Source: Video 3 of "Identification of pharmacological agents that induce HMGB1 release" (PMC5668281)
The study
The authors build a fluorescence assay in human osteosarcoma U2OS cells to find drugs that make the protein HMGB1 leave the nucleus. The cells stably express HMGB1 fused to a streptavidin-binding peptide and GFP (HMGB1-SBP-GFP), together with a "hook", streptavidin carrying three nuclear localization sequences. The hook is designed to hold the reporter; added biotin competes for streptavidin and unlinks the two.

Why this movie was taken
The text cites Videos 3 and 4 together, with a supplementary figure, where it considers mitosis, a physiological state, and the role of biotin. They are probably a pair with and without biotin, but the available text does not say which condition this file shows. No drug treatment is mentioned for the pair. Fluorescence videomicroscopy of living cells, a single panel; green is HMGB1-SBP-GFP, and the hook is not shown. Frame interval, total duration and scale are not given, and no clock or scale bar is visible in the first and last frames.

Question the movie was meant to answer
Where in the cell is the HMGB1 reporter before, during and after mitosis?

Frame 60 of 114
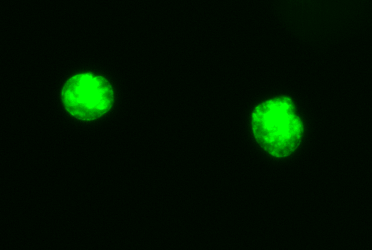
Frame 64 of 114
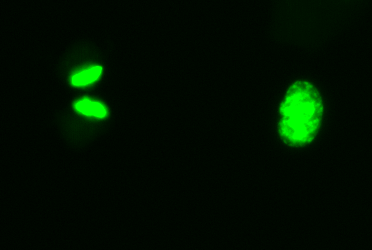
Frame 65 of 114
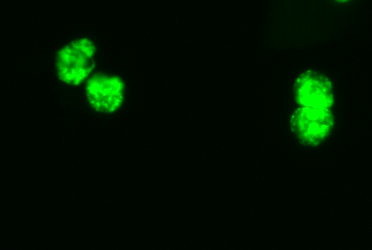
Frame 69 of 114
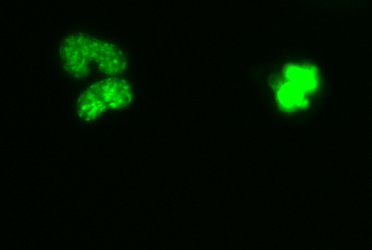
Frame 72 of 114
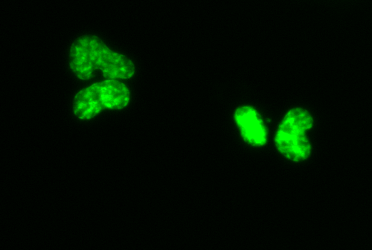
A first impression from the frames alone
HMGB1 stays on mitotic chromosomes, and the hook itself might cause this. Seen: in both divisions nearly all displayed reporter sits on condensed chromosomes, with only a faint pool outside. The notes find a bright non-chromosomal pool in the paired Video 4. Established: streptavidin is a tetramer with several binding sites, and NLS sequences are basic. Inference: one hook could carry several HMGB1 molecules and add basic charge, making a multivalent DNA binder that dwells longer on chromosomes than HMGB1 alone. The retention could then be partly engineered rather than physiological, in which case biotin would change mitotic localization without any export.

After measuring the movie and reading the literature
Engineered anchor may keep HMGB1 on dividing chromosomes
In 2 of 2 cell divisions where an HMGB1 reporter appears still linked to an engineered nuclear anchor it stays almost wholly on the chromosomes, whereas in 2 of 2 divisions in a paired movie where it appears unlinked by biotin a large share spreads through the cell; whether and how the anchor causes this was not tested.

The decisive tests are missing: no reporter without hook, no hook image in mitosis, no FRAP and no biotin label on the files. What follows is a contrast of 2 divisions against 2.

HMGB1 is a mobile DNA-binding protein. When the nuclear envelope breaks down it may stay on chromosomes or spread. In this assay a second force acts: the reporter can be tied to streptavidin with three nuclear localization sequences until biotin unties it.

In Video 3, in 2 of 2 divisions, the reporter lies almost entirely on condensed chromosomes. The cytoplasm is not empty: it is 10-14 grey levels above background, and in the anaphases hardly changes with distance, so it is not only glare. Chromosomes are at least 15-21 times brighter, a lower bound because over half their pixels are clipped.

In Video 4 nuclei begin speckled and turn smooth between about frames 14 and 20, the change the paper describes on biotin addition. Then 2 of 2 divisions have a cell-filling pool of 54-65 grey levels, about five times Video 3's, with chromosomes about three times brighter than cytoplasm. I infer that Video 3 is without biotin and Video 4 with.

Some measurements weaken this. Interphase brightness matches only roughly. Video 4 cells already have faint cytoplasm before division, and one interphase neighbour in Video 3 does too. One Video 3 nucleus is only moderately speckled. Video 4's dividing cells are adjacent, so cell-to-cell difference is not excluded.

The observation is confirmed. The interpretation is partly supported: hook attachment is the likeliest main cause of the difference (about 75%), and the threefold enrichment left in Video 4 suggests that HMGB1 also binds by itself. Multivalency is untested. Simpler accounts have precedent in other proteins: an SV40 NLS alone enriches a neutral tag on mitotic chromosomes, read as import-linked, and added positive charges do so without import.

The source paper already states the central fact, that mitotic cytoplasmic reporter requires biotin. In the passages read it gives no ratio; Fig. S4 was unavailable. HMGB proteins on mitotic chromosomes are known. What is left is a measurement and a caution: a hooked reporter may mislead about where HMGB1 sits in mitosis. A hook-free reporter, NLS-free or monovalent hooks, and FRAP with and without biotin would decide.

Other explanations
1. Ordinary HMGB1 chromosome binding, hook irrelevant (about 8%). For: HMGB proteins are reported on mitotic chromosomes, and 3x enrichment persists in Video 4. Against: the 5x difference in cytoplasm, 2 v 2 divisions.
2. Display scaling, saturation or halo (about 5% for the whole contrast). For: 51-60% clipped chromatin pixels, unknown display scaling, rough brightness match. Against: cytoplasm unclipped; plateau with distance from chromatin in both anaphases.
3. Cell-to-cell difference in expression or in hook:reporter ratio (about 9%). For: only two mother cells per movie, adjacent in Video 4, with faint interphase cytoplasm there. Against: rough match of nuclear brightness. Not excluded.
4. Biotin, time or imaging alters HMGB1 binding itself (about 3%). No evidence either way.
Within the hook explanation, multivalency, charge, import-linked enrichment and a separate hook partner cannot be separated.

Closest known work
Nearest opened: PMC5668281, the source paper: states that the mitotic cytoplasmic pool depends on biotin. Left as new: only the measured contrast and the caution that the hook may bias mitotic localization.
PMC5156526, Teves 2016 (opened): an SV40 NLS enriches HaloTag on mitotic chromosomes while HaloTag alone is excluded; a basic plant NLS is not enriched, which the authors read as import-linked. Cites Pallier 2003 for HMGB proteins excluded after fixation. Differs: Sox2/Halo, mouse ES cells, no hook.
PMC6353955, Raccaud 2019 (opened): added positive charges raise mitotic chromosome binding of YPet and of four transcription factors, independently of import; HMGB2 listed among enriched factors. Differs: no streptavidin, no HMGB1 test in passages read.
PMC10179549, HMGB2 review (opened): HMGB2 associated with mitotic chromosomes as Sox2 is.
Pallier et al. 2003, Mol Biol Cell: nearest HMGB1 result by title, not read; the id I tried from memory, PMC181577, was not in the open collection.
PMC6175952, PMC6787181 (not opened; abstracts): other RUSH hooks, no mitosis in the abstracts.

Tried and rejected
Halo only: rejected for the two anaphases, as cytoplasm stays at 11-14 out to 17 px; not rejected for the thin rims in frames 62 and 69. Saturation as the cause of the contrast: rejected, since cytoplasm is unclipped. Lasting reporter loss through division: not seen, though the clipped dip at frame 64 limits this. Videos 1 and 2 as extra mitoses: rejected, no clear division. First multi-Otsu segmentation of Video 4 included neighbouring cells; far-cytoplasm rule used instead, with some crops cutting cells. Ten literature searches found no hook-in-mitosis paper.

